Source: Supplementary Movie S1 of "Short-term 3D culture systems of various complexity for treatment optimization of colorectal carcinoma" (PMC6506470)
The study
The authors set up short-term 3D cultures of human colorectal cancer lines, alone or mixed with fibroblasts and endothelial cells, and use them to test drugs and drug combinations.

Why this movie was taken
To follow the three cell types in an HCT116 co-culture from seeding. No drug treatment is mentioned. About 1000 cells were seeded per well in a low-attachment U-bottom plate, in medium with 2.5% Matrigel. Cells were labelled with CellTracker dyes before mixing: HCT116 tumour cells blue, CCD18co normal colon fibroblasts green (1:1 with tumour cells), ECRF24 immortalized endothelial cells red (5%). Single panel of widefield fluorescence; the Methods describe Z-stacks projected by focus stacking. One image every 30 min for 24 h; the clock is printed at lower left. The bar in the frames reads 1000 µm (the caption says 200 µm). The large blurred blue disc left of the cells is not identified by the paper.

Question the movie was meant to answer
How do the arrangement of the cells and the positions of the three cell types change, if at all, during the first 24 h after seeding?

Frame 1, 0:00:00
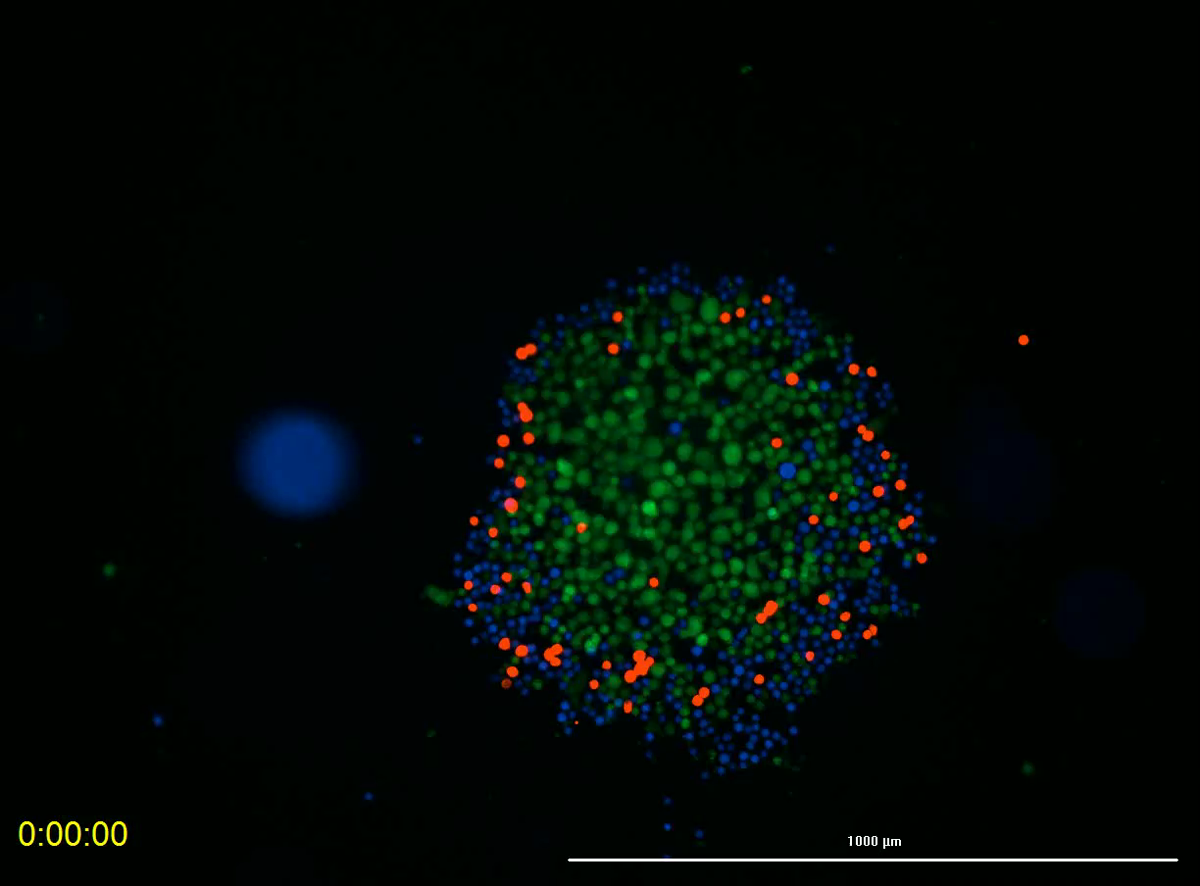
This well holds a miniature colorectal tumour with stroma, at the point where separate cells must become a tissue. HCT116 tumour cells should bind one another through cadherins: in similar low-attachment wells, HCT116 cells that had lost P-cadherin failed to form spheroids [PMC5773514]. CCD18co fibroblasts can bind neighbours and matrix, and in ovarian co-cultures added fibroblasts turned loose aggregates compact [PMC11464915], perhaps through contraction. ECRF24 endothelial cells are the minority. Because the plate resists attachment, cells have mainly each other and the dilute Matrigel to hold on to. The movie tests whether they compact, and whether the three types mix or sort. The dyes mark each cell's origin, not its activity.

At time zero the cells have settled into a loose layer but have not built a spheroid: nearly all are round and individually resolved, with gaps between them and a ragged edge. The arrangement is already uneven. Fibroblasts, many of them larger, fill the centre, smaller tumour cells mostly lie around the rim, and endothelial cells are scattered singly or in small clumps, mainly toward the periphery. The paper's companion wells with other tumour lines start the same way, so this is no accident of one well. Faster settling of the larger fibroblasts probably contributed, so this pattern alone is not evidence of active sorting; focus stacking may also hide cells beneath others. The layer spans roughly 800 µm by the printed bar, which gives more plausible cell sizes (about 14-15 µm) than the caption's 200 µm.

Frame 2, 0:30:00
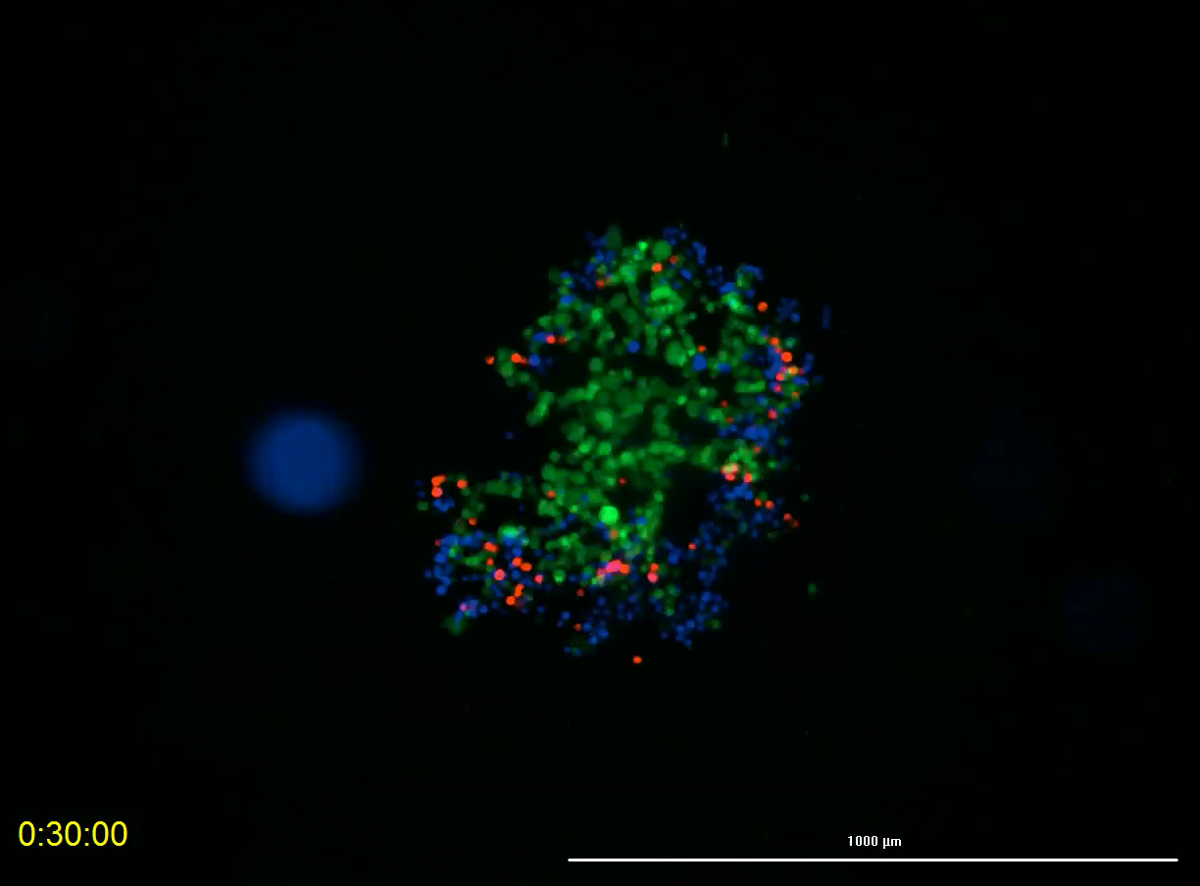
The cells have begun to aggregate: within half an hour the loose layer has drawn in from about 800 to 650-700 µm and broken into connected clumps. Fibroblasts now join in strands and patches, some as rods up to about 40 µm long, either stretched or lined up in file, and tumour cells gather in small clusters. Holes and a deep notch have opened between them, as expected if cells pull on close neighbours faster than the whole sheet can follow. Early adhesion, probably cadherin-based, plus cortical actomyosin tension could drive this, but sliding down the curved well or fluid movement could also crowd and tear a weakly bound layer. The whole group has also shifted, which favours some passive movement.

The inherited arrangement largely persists: fibroblasts remain central, tumour cells peripheral, and endothelial cells mostly near the edge among tumour cells, so there is no clear sorting yet. Overlapping dyes suggest that cells are stacking. The endothelial cells lose dye signal fast: their total falls to less than half while tumour and fibroblast totals fall by only about a tenth, and many look dimmer and smaller even where they lie exposed at the edge. Burial cannot explain all of this; dye loss, bleaching or cell damage could.

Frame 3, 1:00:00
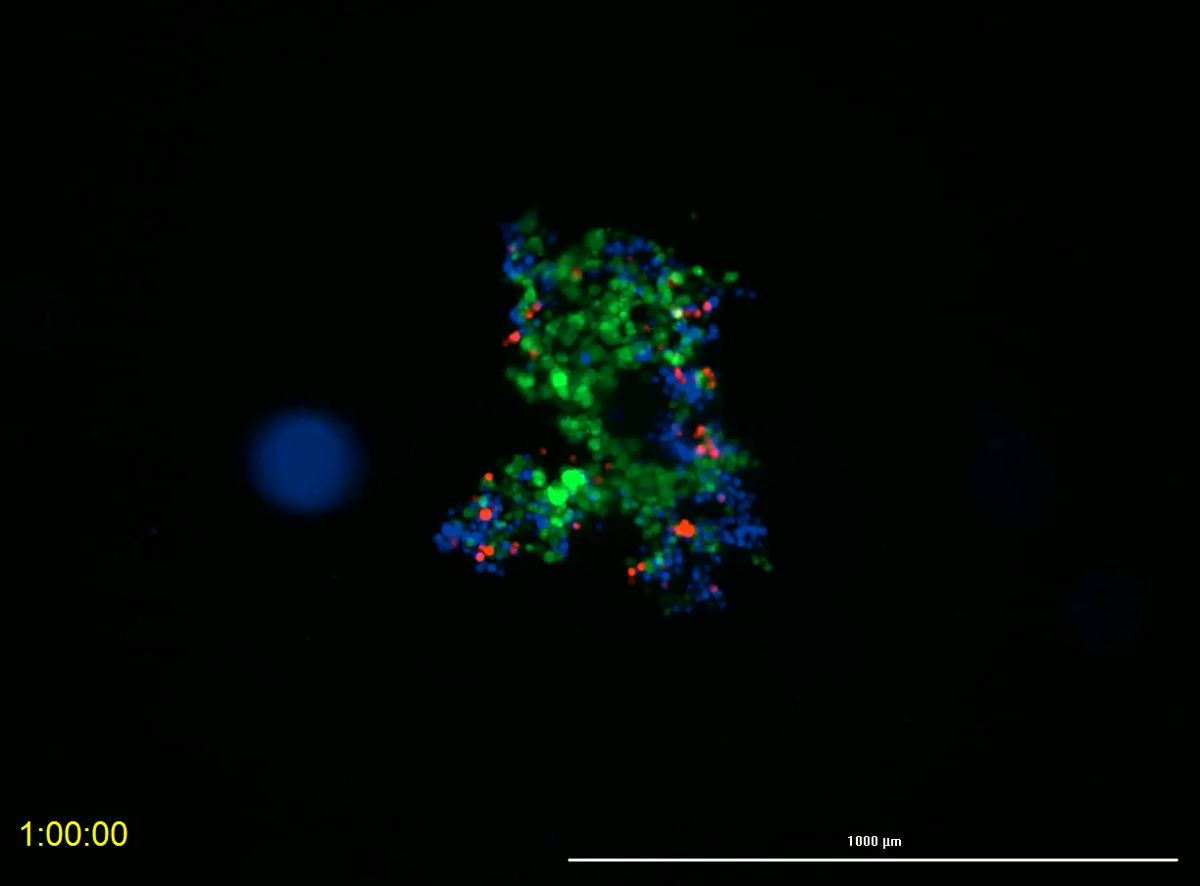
The cells are now holding together as a connected but very open network, which pulls in on itself and gapes where it is weak. The longest span falls only slightly, from about 720 to 665 µm, but the width drops from about 665 to 560 µm and cells crowd more tightly within the lobes. A broad hole lies between the central fibroblasts and a strip of tumour cells, and a deep notch separates two lower lobes that remain joined through fibroblast-rich bridges. Cohesive clumps linked by narrow bridges suggest that contacts are now bearing load. Cell tension probably contributes, though settling along the curved well could still produce the same shape.

Tumour cells form denser patches in which single outlines are harder to see, consistent with tighter contacts or stacking. Endothelial cells remain mostly near the edge, some in tight clumps, perhaps from chance encounters. Fibroblasts still dominate the interior, so the cells are gathering locally without clear sorting.

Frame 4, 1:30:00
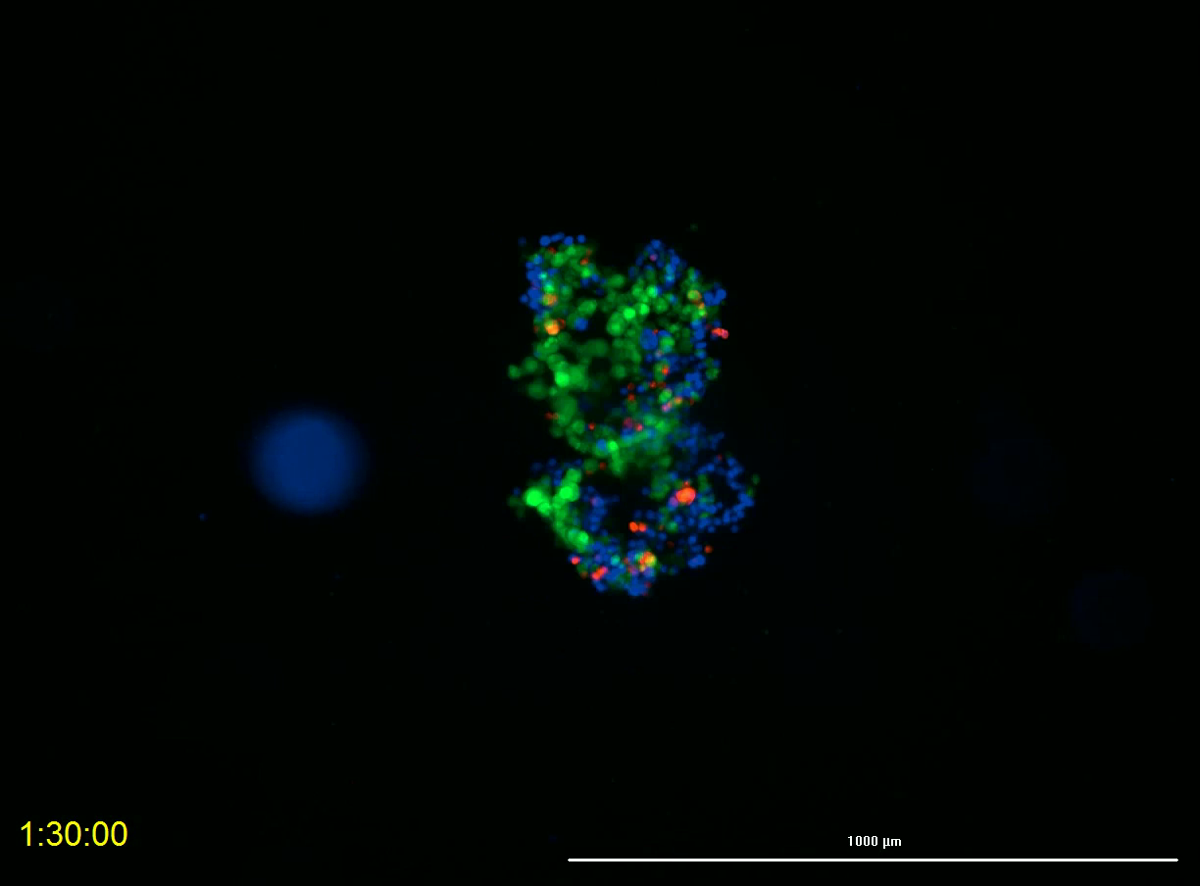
The aggregate is folding in on itself, with whole lobes moving as cohesive pieces. Its width falls from about 560 to 410 µm and its length from about 665 to 590 µm. The left lower lobe appears to have swung inward: its bright fibroblasts, once near the hinge, now lie on the outer edge, while its tumour and endothelial tip seems to have met the opposite lobe, turning the open notch into a ring around a hole. That tip moved roughly 200 µm or more in 30 minutes, too fast for ordinary cell crawling. Shortening across many linked cells could add up to such a swing, but sliding down the well or fluid flow could also produce it.

Contraction is uneven: the upper hole narrows as the tumour strip closes on the fibroblasts, while a new notch opens at the top. Some endothelial cells now lie deeper, probably carried in by folding. Tumour cells still line much of the rim, and most cells remain round, so cell-type sorting is not evident.

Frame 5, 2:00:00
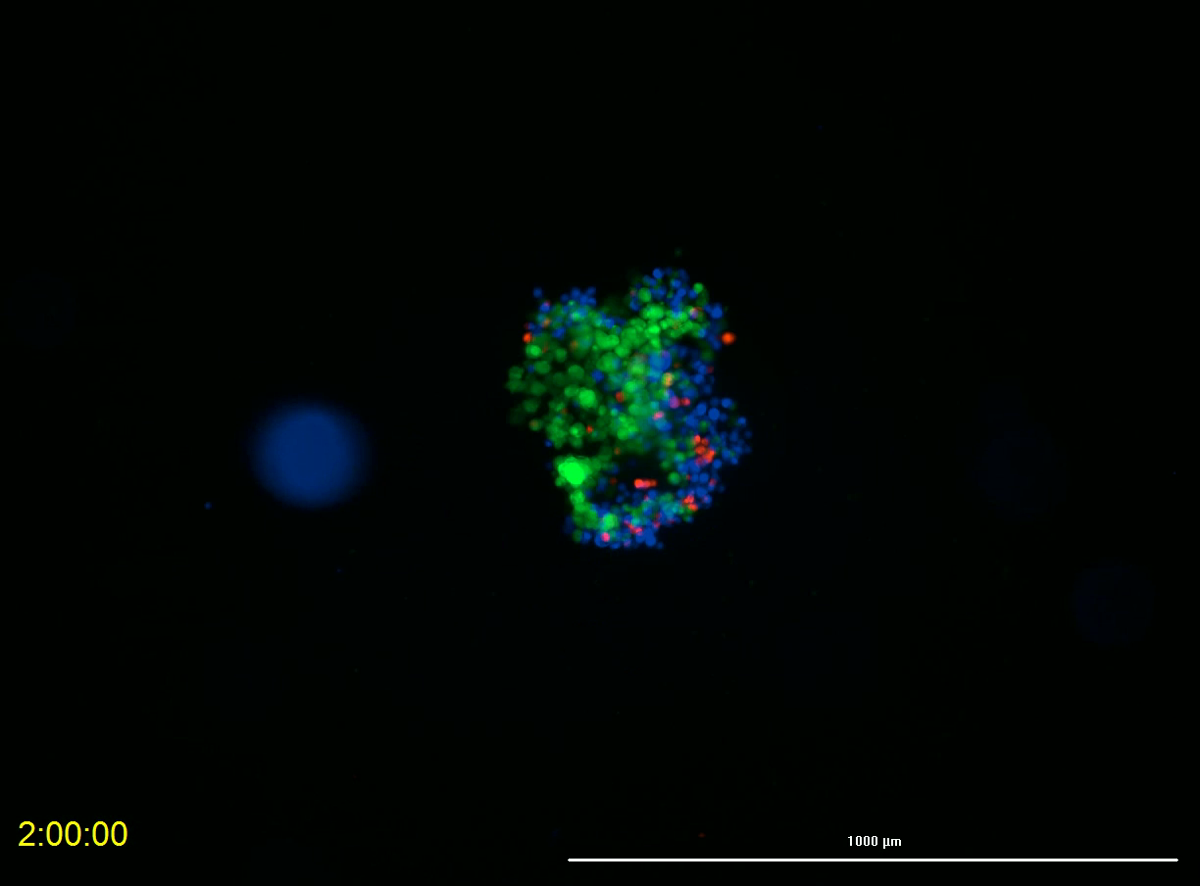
The aggregate is closing its gaps and changing from a folded network into a more continuous mass. It shortens along its long axis from about 590 to 460 µm, while its width barely changes (about 410 to 395 µm). Both ends move inward, so this is not simple drift of the whole group. Tension along the linked cells would pull in the long axis this way, although settling into the curved well could also bring the ends together.

Fibroblasts now fill most of the upper hole. The bright fibroblasts of the lower lobe have gathered from a loose strand into a tight knot beside the upper mass, nearly closing the side notch. Fibroblast contraction may contribute, but the dye cannot show it. A smaller lower hole persists, ringed by tumour cells and fibroblasts.

Fibroblasts reach the left edge and tumour cells dominate the right and much of the rim, a layout largely inherited from the lobes. Endothelial cells remain scattered in small groups. One compact endothelial clump now appears looser, through rearrangement or a change in focus. Most cells are still round and distinct, so compaction remains incomplete.

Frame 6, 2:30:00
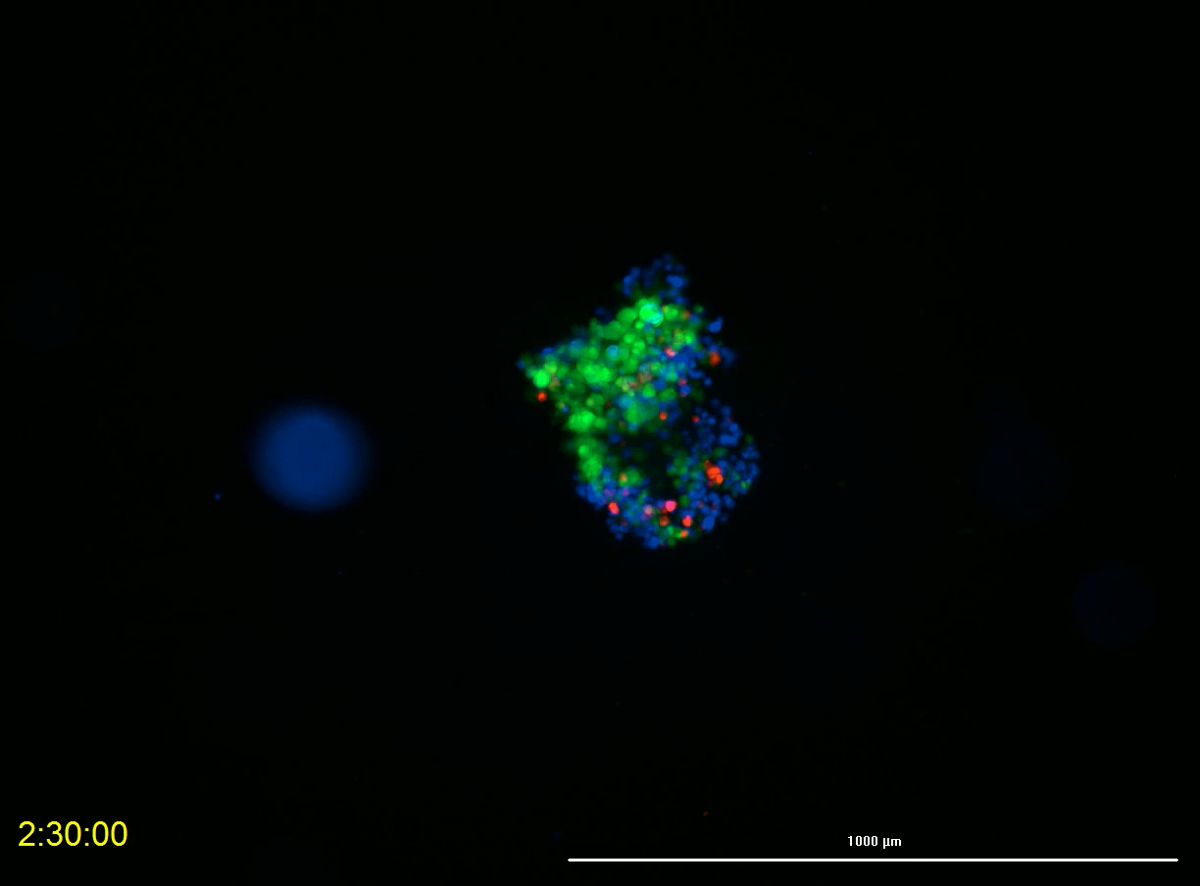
The fibroblast-rich part is compacting while the tumour-rich side loosens, so the aggregate is still reshaping unevenly. Its overall span hardly changes (about 395 by 460-480 µm), but the loose left flank of fibroblasts has drawn into a dense wedge. The tumour cells and one endothelial cell on that corner moved inward and down with it, the endothelial cell by roughly 100 µm, suggesting they were carried along. Brighter, overlapping fibroblasts suggest stacking, though focus could contribute.

The side notch has closed: the bright fibroblast knot is no longer distinct, and a continuous fibroblast strand now joins the upper mass to the lower lobe. The knot probably merged upward under tension. On the opposite side, the tumour-rich join has thinned and a new notch opens toward the persistent hole, so the earlier closing was not steady. Fibroblast contraction with weaker tumour-cell contacts would fit, but passive folding could too. Tumour cells still dominate the rim and endothelial cells stay scattered, without clear sorting.

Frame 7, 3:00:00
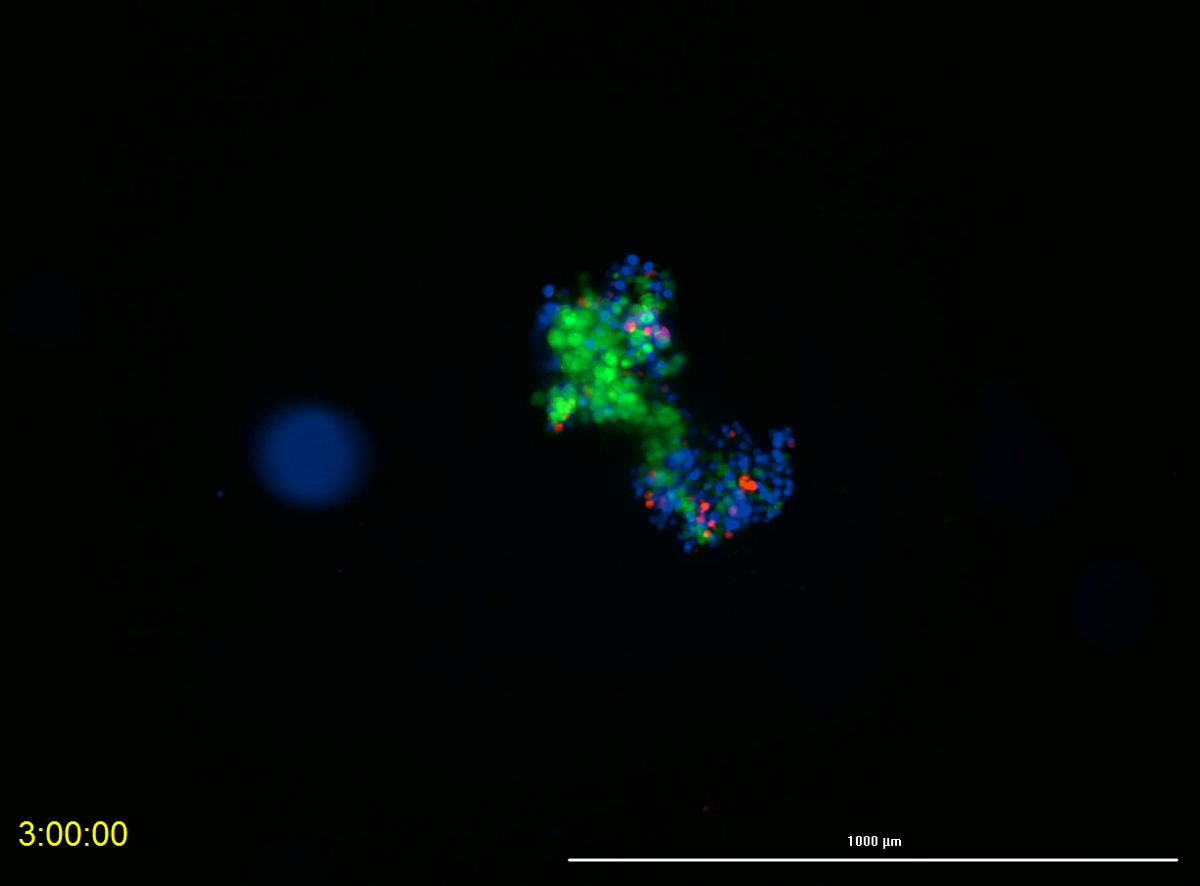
The aggregate has torn open at its weakest, tumour-rich join, leaving two lobes held together by a fibroblast bridge roughly 60-80 µm wide. The ring around the lower hole is now open to the outside, and the left notch has reopened, so its closure did not last. The lobes moved apart: the lower one shifted about 60 µm to the right with its endothelial clump intact, while the upper one appears to have turned, its top moving left and its left corner dropping. The linking fibroblasts were probably drawn out between them.

The upper, fibroblast-rich lobe narrowed from about 360 to 250 µm, with outlines more blurred, consistent with compaction and stacking, though rotation contributes. Tumour cells in the lower lobe remain round and loosely packed. This supports stronger cohesion or contraction among fibroblasts, but the surviving bridge may simply have been thicker, and flow could have added to the pull. Endothelial cells newly distinct in the upper lobe were probably exposed by turning. Separation into fibroblast-rich and tumour-rich lobes still reflects inherited layout and tearing more than cell sorting.

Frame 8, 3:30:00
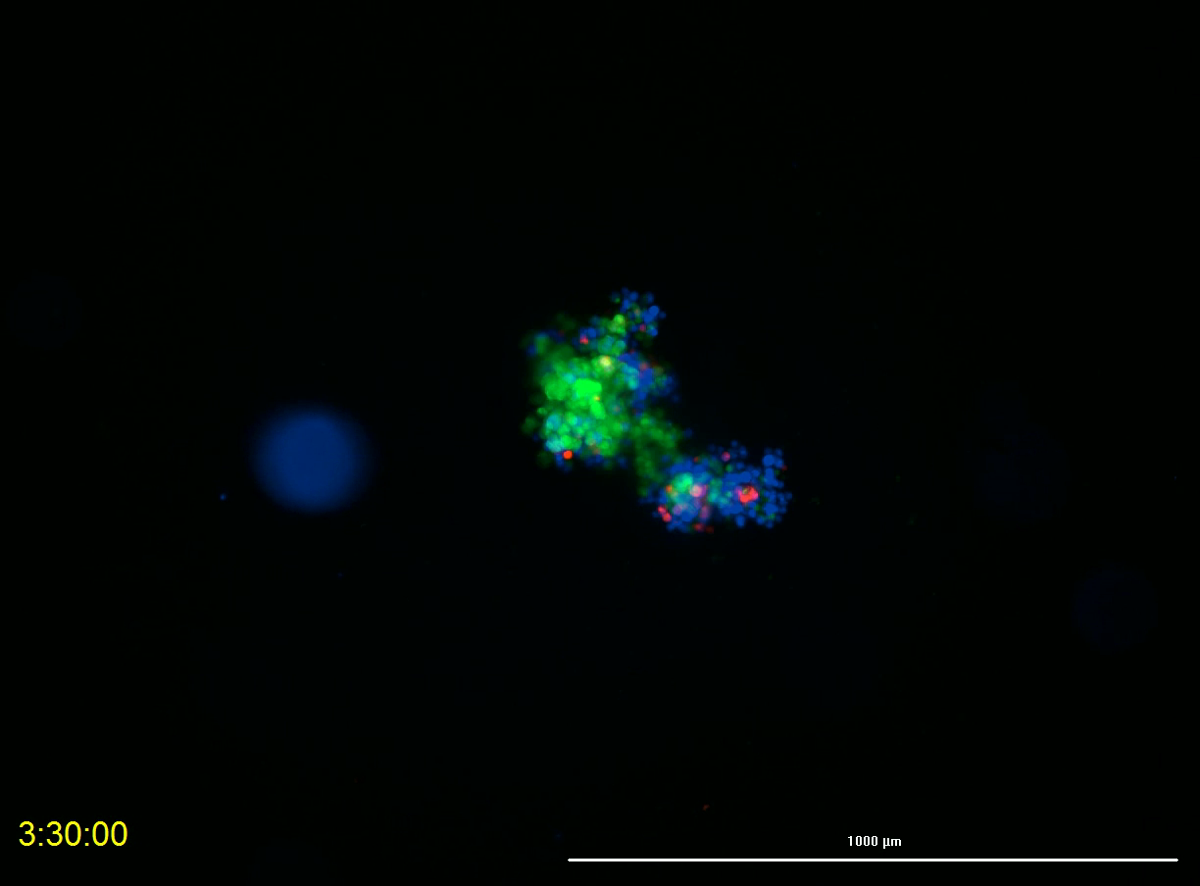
The tumour-rich lobe is now the part that is compacting, while the two lobes draw closer without separating further. Its depth falls from about 210 to 150 µm while its length shrinks only slightly, and the open crescent becomes two denser clumps. In the clump nearer the bridge, fibroblasts from the lower edge seem to have gathered into a bright central knot, with blurred endothelial cells over it and tumour cells around it. The edge probably folded upward and stacked, so this resembles a fibroblast core but is not yet evidence of sorting. Fibroblast pulling, tumour-cell adhesion or passive folding could each contribute.

The fibroblast-rich lobe keeps its size (about 250 µm wide) and moves down roughly 55 µm, its corner endothelial cell travelling with it. The endothelial group on its inner side is no longer distinct, probably turned under or buried. The fibroblast bridge has held at a similar width, so it still bears load. Compaction is therefore not confined to fibroblast-rich regions.

